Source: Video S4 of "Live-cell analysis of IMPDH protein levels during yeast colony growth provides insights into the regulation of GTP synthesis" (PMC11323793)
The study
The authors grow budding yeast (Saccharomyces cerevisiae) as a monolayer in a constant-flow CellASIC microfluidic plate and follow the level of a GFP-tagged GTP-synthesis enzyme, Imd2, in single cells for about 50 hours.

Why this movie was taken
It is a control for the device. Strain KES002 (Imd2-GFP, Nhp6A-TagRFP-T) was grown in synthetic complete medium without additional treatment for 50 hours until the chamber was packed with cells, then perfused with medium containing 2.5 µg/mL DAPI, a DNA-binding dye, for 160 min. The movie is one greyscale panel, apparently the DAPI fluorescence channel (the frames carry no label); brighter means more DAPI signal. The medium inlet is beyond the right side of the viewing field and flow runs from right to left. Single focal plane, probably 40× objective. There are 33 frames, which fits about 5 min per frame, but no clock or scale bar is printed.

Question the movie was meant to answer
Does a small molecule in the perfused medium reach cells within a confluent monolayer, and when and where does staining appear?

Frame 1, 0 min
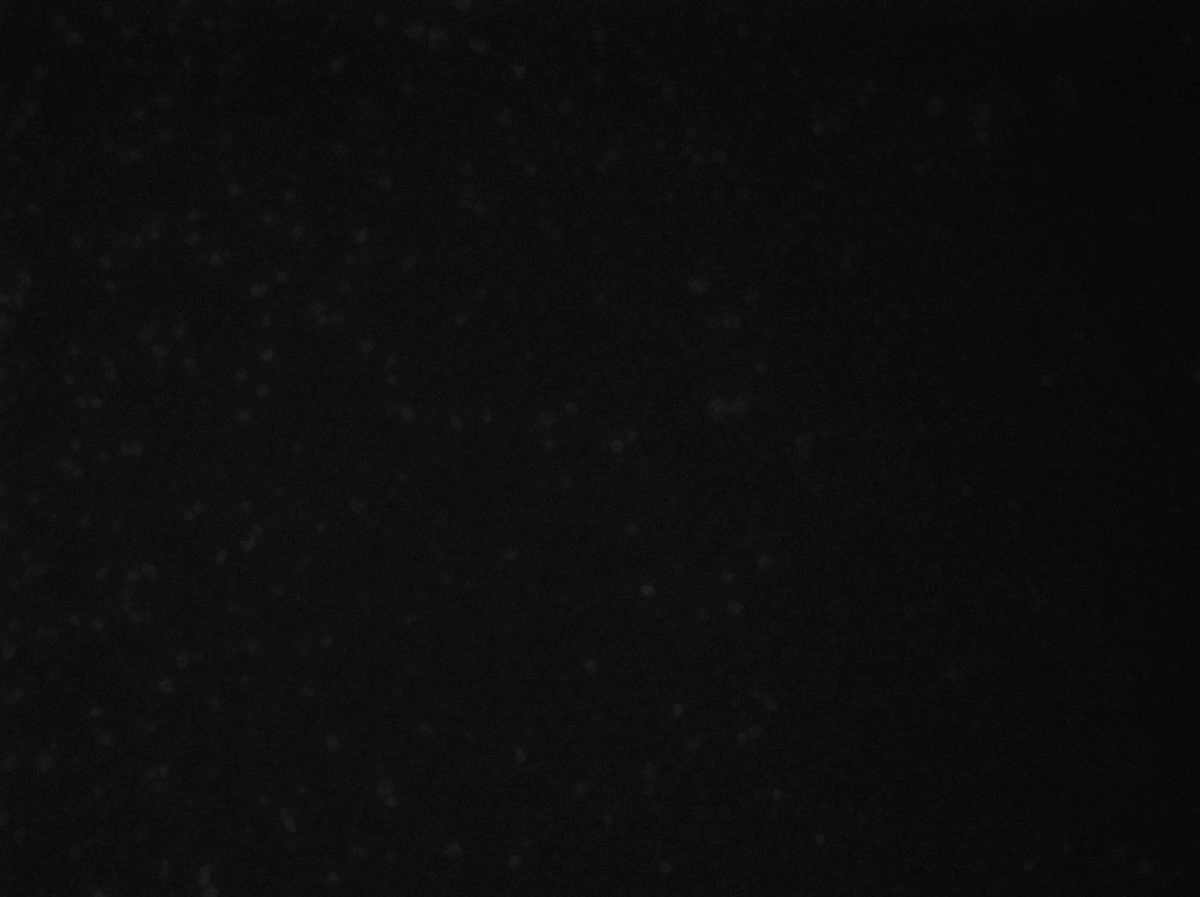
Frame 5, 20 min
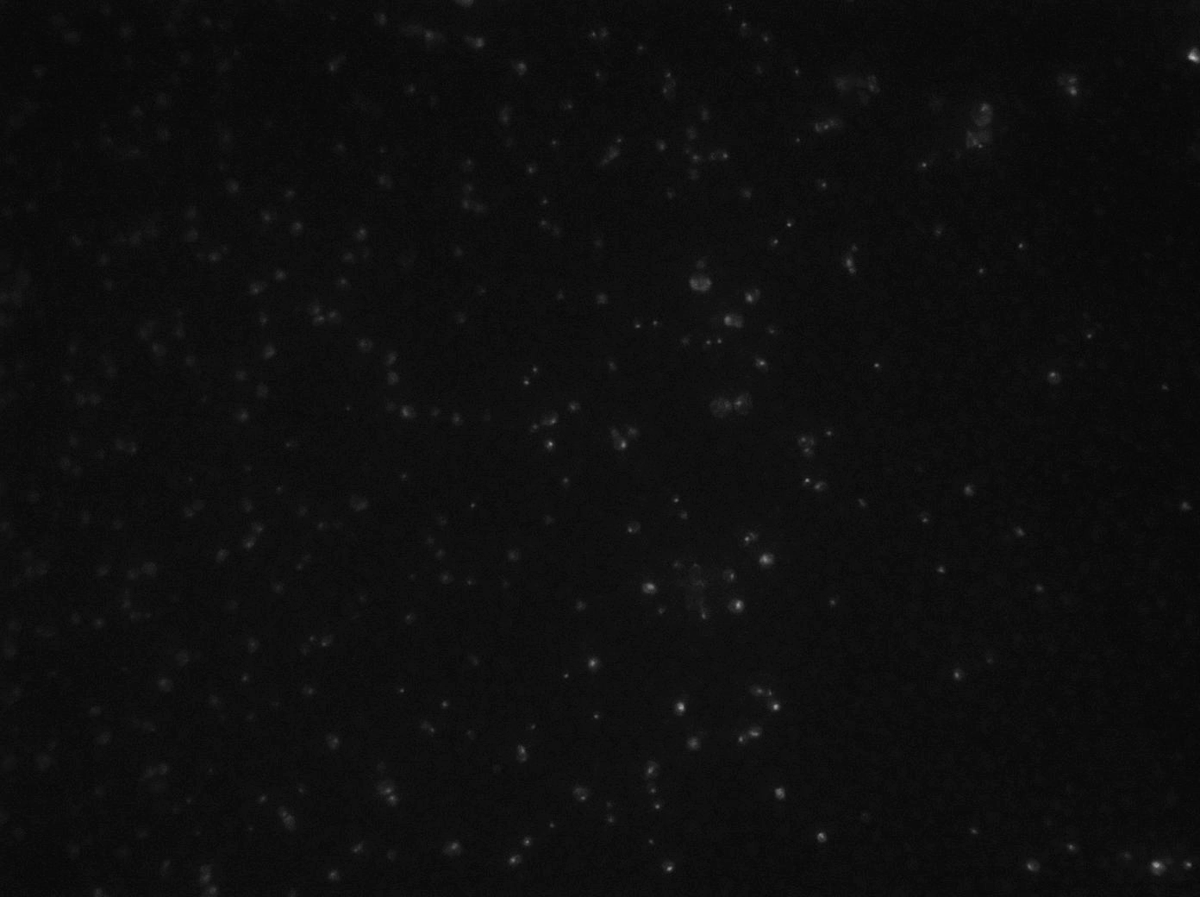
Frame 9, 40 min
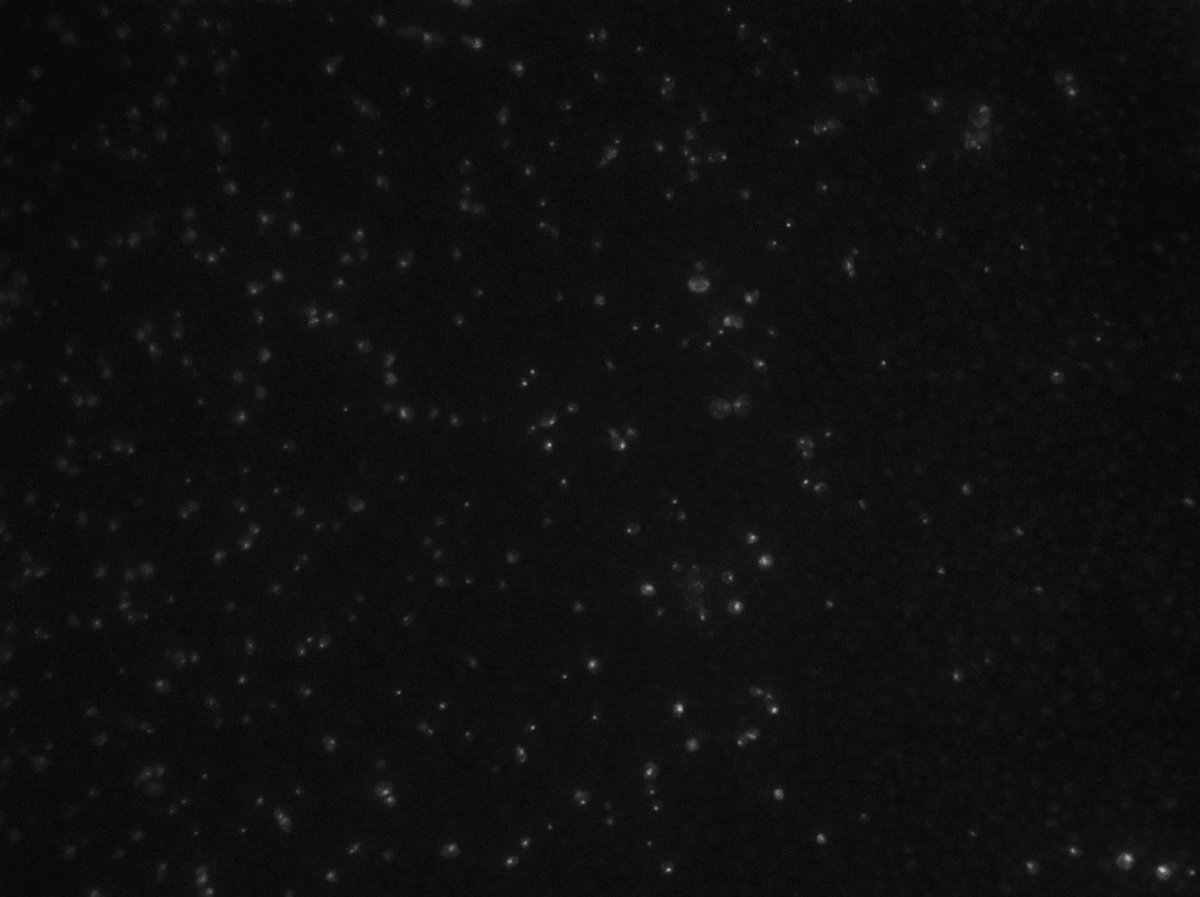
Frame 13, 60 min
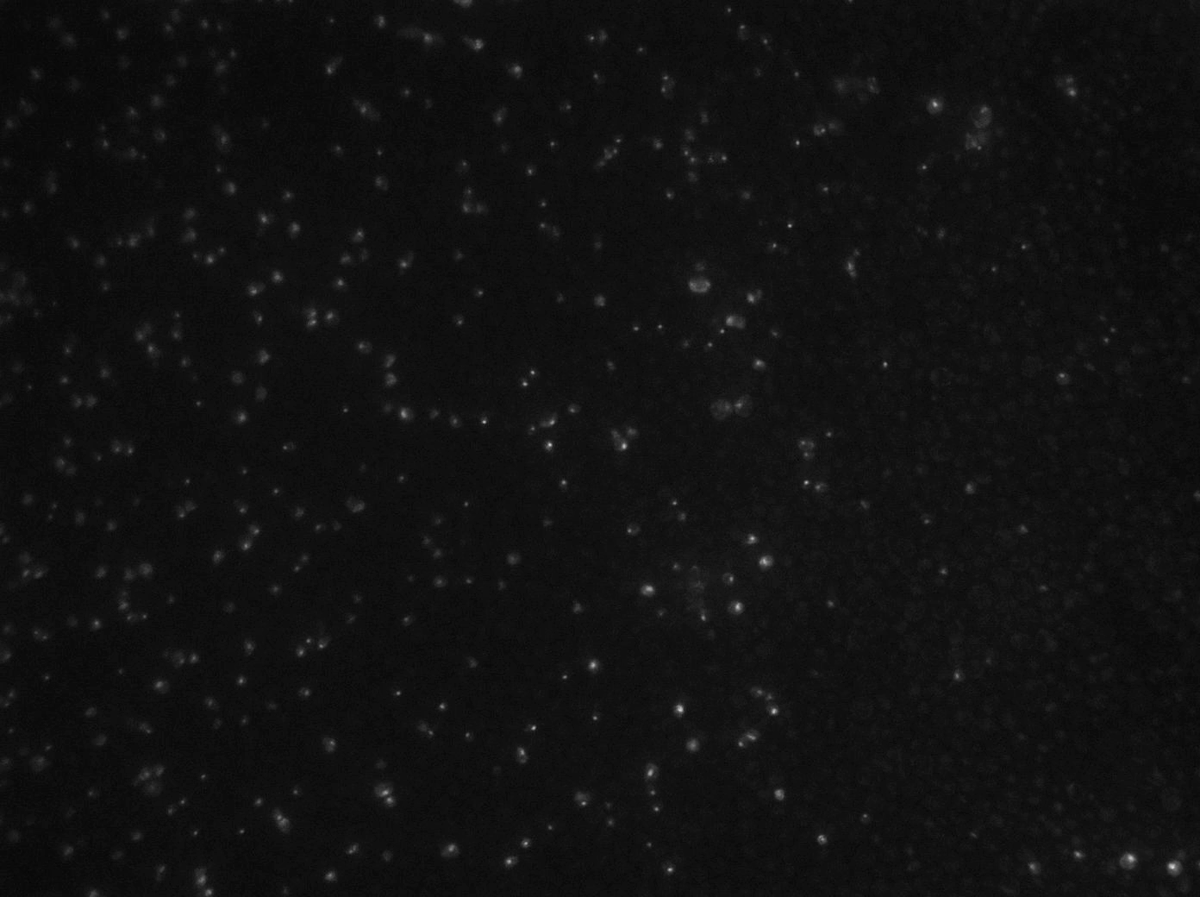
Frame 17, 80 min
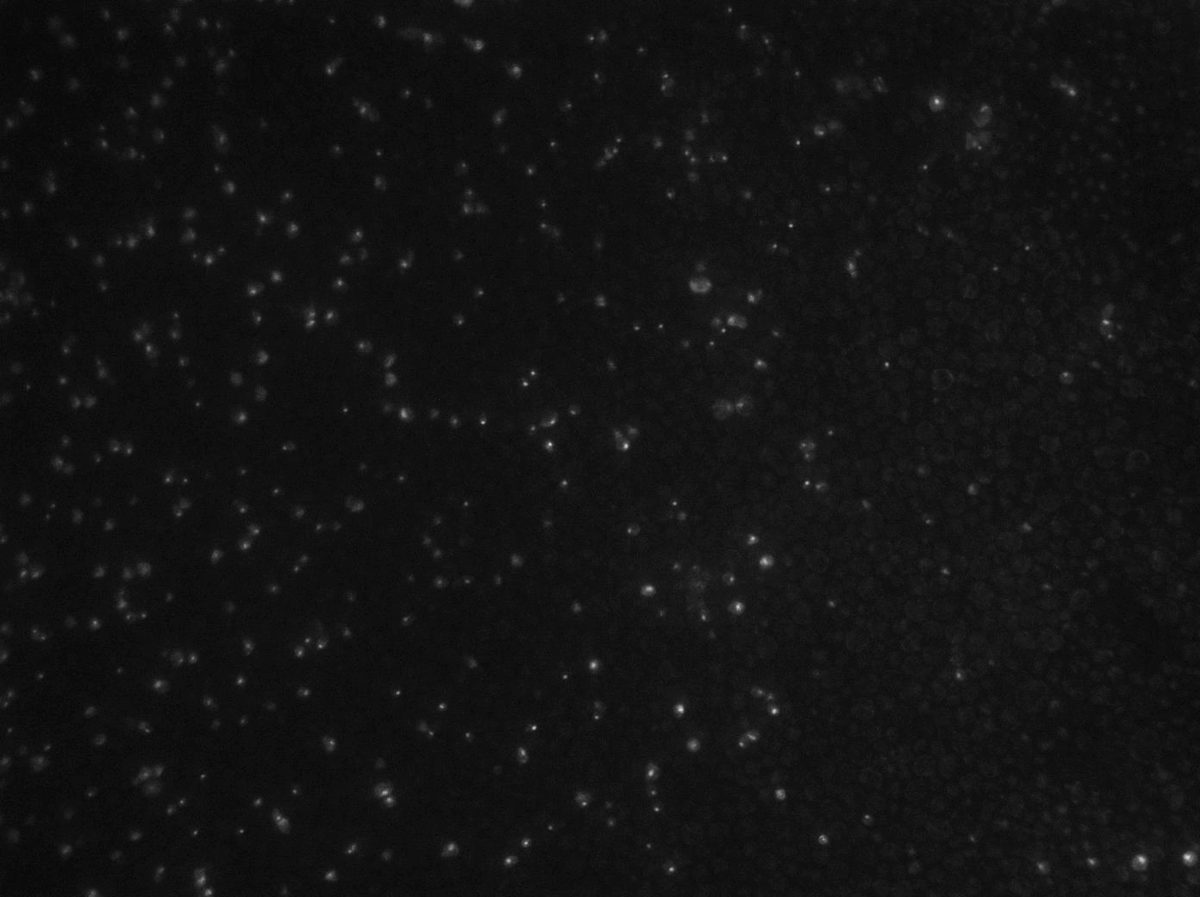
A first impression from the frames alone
The DAPI front is slow and seems to be held back past mid-field, where permeable cells are dense. Seen: inlet-side and mid-field permeable cells stain within 5-10 min, while those farthest downstream brighten mainly between 20 and 40 min and continue rising later. The earlier notes put half-rise at about 10, 15-20 and 35 min. Established: DAPI binds DNA reversibly, so a bed of accessible DNA can retard it. Inference: permeable cells may act like a chromatography bed, delaying a binding solute more than a non-binding nutrient. If so, DAPI timing is a conservative measure of delivery for weakly bound solutes but says little about nutrients that cells consume.

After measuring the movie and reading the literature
DNA dye creeps slowly through packed yeast
In one packed layer of yeast, a DNA dye washed in from the right reached half its brightness in leaky (probably dead) cells after about 15 minutes near mid-field and about 48 minutes at the far left, slowing smoothly with distance; what holds it back (DNA in dead cells, uptake by living cells, or poor transport) was not tested.

What decides the cause is missing: no non-binding tracer and no second DAPI dose, and none of the other movies has DAPI. The mechanism is therefore untested.

What is seen is a delay. Between mid-field and the far left, all 197 of 197 leaky cells at x<400 reach half brightness later than the median mid-field cell, and 134 of 149 mid-field cells do so before the left median. Median half-rise goes from 14.6 min to 48.1 min. Lamp, drift and focus do not explain this.

Two parts of the first reader's account do not hold. Only 27 of 83 clean spots nearest the inlet have gained signal by 10 min, and 54 of 83 reach half-rise later than the left median; some appear late or move away. And the front is not held back at a particular place: a smooth curve beats a hinge using all 346 cells.

Could DNA in dead cells be the brake? It is allowed and mildly favoured. A sink following dead-cell density fits best at five of five assumed source positions and beats a uniform sink in 14 of 19 bootstraps. But anything rising leftward would do, several fits hit their bounds, and fits without any sink are nearly as good as a uniform one. The lane test cannot help: simulation says the effect would be far below the scatter. Living cells also take up dye. Their haze outweighs the bright spots at x>=700 by 4.7 to 1 at 60 min, but the spots outweigh the haze at x<400 (645 versus 223), and irreversible living-cell uptake alone fits poorly in a check. I put shared reversible binding at 40%, dead-cell DNA as main brake at 25%, and slow transport alone at 25%.

The paper already reports the delay, within 10 min versus up to an hour, and Fig. S2 shows only the 60-min image. The idea that a DNA dye is held back by the DNA it stains was stated for Hoechst in spheroids in 1985 (PMC1977149). What remains new is a per-cell timing curve in one yeast monolayer.

Inferred: if binding matters, DAPI arrives later than a non-binding molecule of similar size would, and says little about nutrients that cells consume.

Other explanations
1. DNA in dead cells is the main brake (first reader), about 25%. For: a sink following measured dead-cell density has the lowest error at 5 of 5 source positions (0.0143, 0.0140, 0.0141, 0.0195, 0.0316 versus uniform 0.0158, 0.0157, 0.0186, 0.0270, 0.0411), and beats uniform in 14 of 19 bootstraps, loses 4, ties 1. A simple left-weighted sink does better still with the source 70 um away (0.0160). A 2D dead-cell simulation correlates weakly with residual timing (rho 0.12-0.14, p 0.017-0.041 uncorrected). Against: anything increasing leftward would fit as well; several fits hit parameter bounds; no kink; upstream dead-cell count in the lane predicts delay weakly after x (rho up to 0.146, p 0.007 uncorrected) but not after x and y (0.02-0.05). That lane null has no power, since the simulation predicts residuals of 0.4-0.5 min against 3.7 min measured.
2. No retention, only slow hindered transport with reversible staining, about 25%. For: error 0.0177, 0.0170, 0.0197 with the source within 40 um, close to the uniform sink; the inlet can be blocked by cells (Fig. 2A). Against: worst at 5 of 5 positions and needs the low D above.
3. Left cells intrinsically slower to stain, about 9%. For: the rise constant stretches. Against: onset shifts too (192 of 197).
4. Artefact of lamp, focus or drift, about 1% for x<800.

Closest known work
Nearest: PMC1977149 (Chaplin 1985, opened). It says Hoechst 33342, 'as a result of its high avidity for cellular DNA, exhibits a marked diffusion/consumption gradient' through cell layers. Same principle; mammalian spheroids and tumours there, and no dead-cell bed. Left as new: only the per-cell timing curve for DAPI in a packed yeast monolayer.
PMC11323793 (source, opened): same left-right delay, no front shape or binding argument.
PMC1977212 (Olive 1985, opened): slow Hoechst penetration; staining depends more on delivery than on selective uptake.
PMC4839563 (Cao 2016, opened): binding slows tobramycin in alginate; less delay at saturating dose.
PMC6298785 (Snoussi 2018, opened): growth-inhibited E. coli soak up a peptide and spare others; dilute culture.
PMC6624017 (opened): nutrient gradients by diffusion and uptake in yeast monolayers; no DNA dye.

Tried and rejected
- Full-field timing against x: weak (rho -0.26, n=429) because right-side spots are mixed, so the claim is limited to x<800.
- Lane test: no power.
- Hinge at mid-field: not favoured with or without outliers.
- Models without reversible staining: superseded; error for no sink fell from 0.0487 to 0.0177 once reversal and an inlet ramp were allowed.
- Ranking depends on choices: with irreversible staining, living-cell uptake had the lowest error (0.0247); with reversible staining (still near-zero reversal in its best fit) it was 0.0249, the worst.
- All model fits use normalised medians of spots kept by a timing filter (335 of 405 at x<1000), so they describe the orderly spots. D and binding capacity trade off, and D often sits at its upper bound. The bootstrap used few iterations.

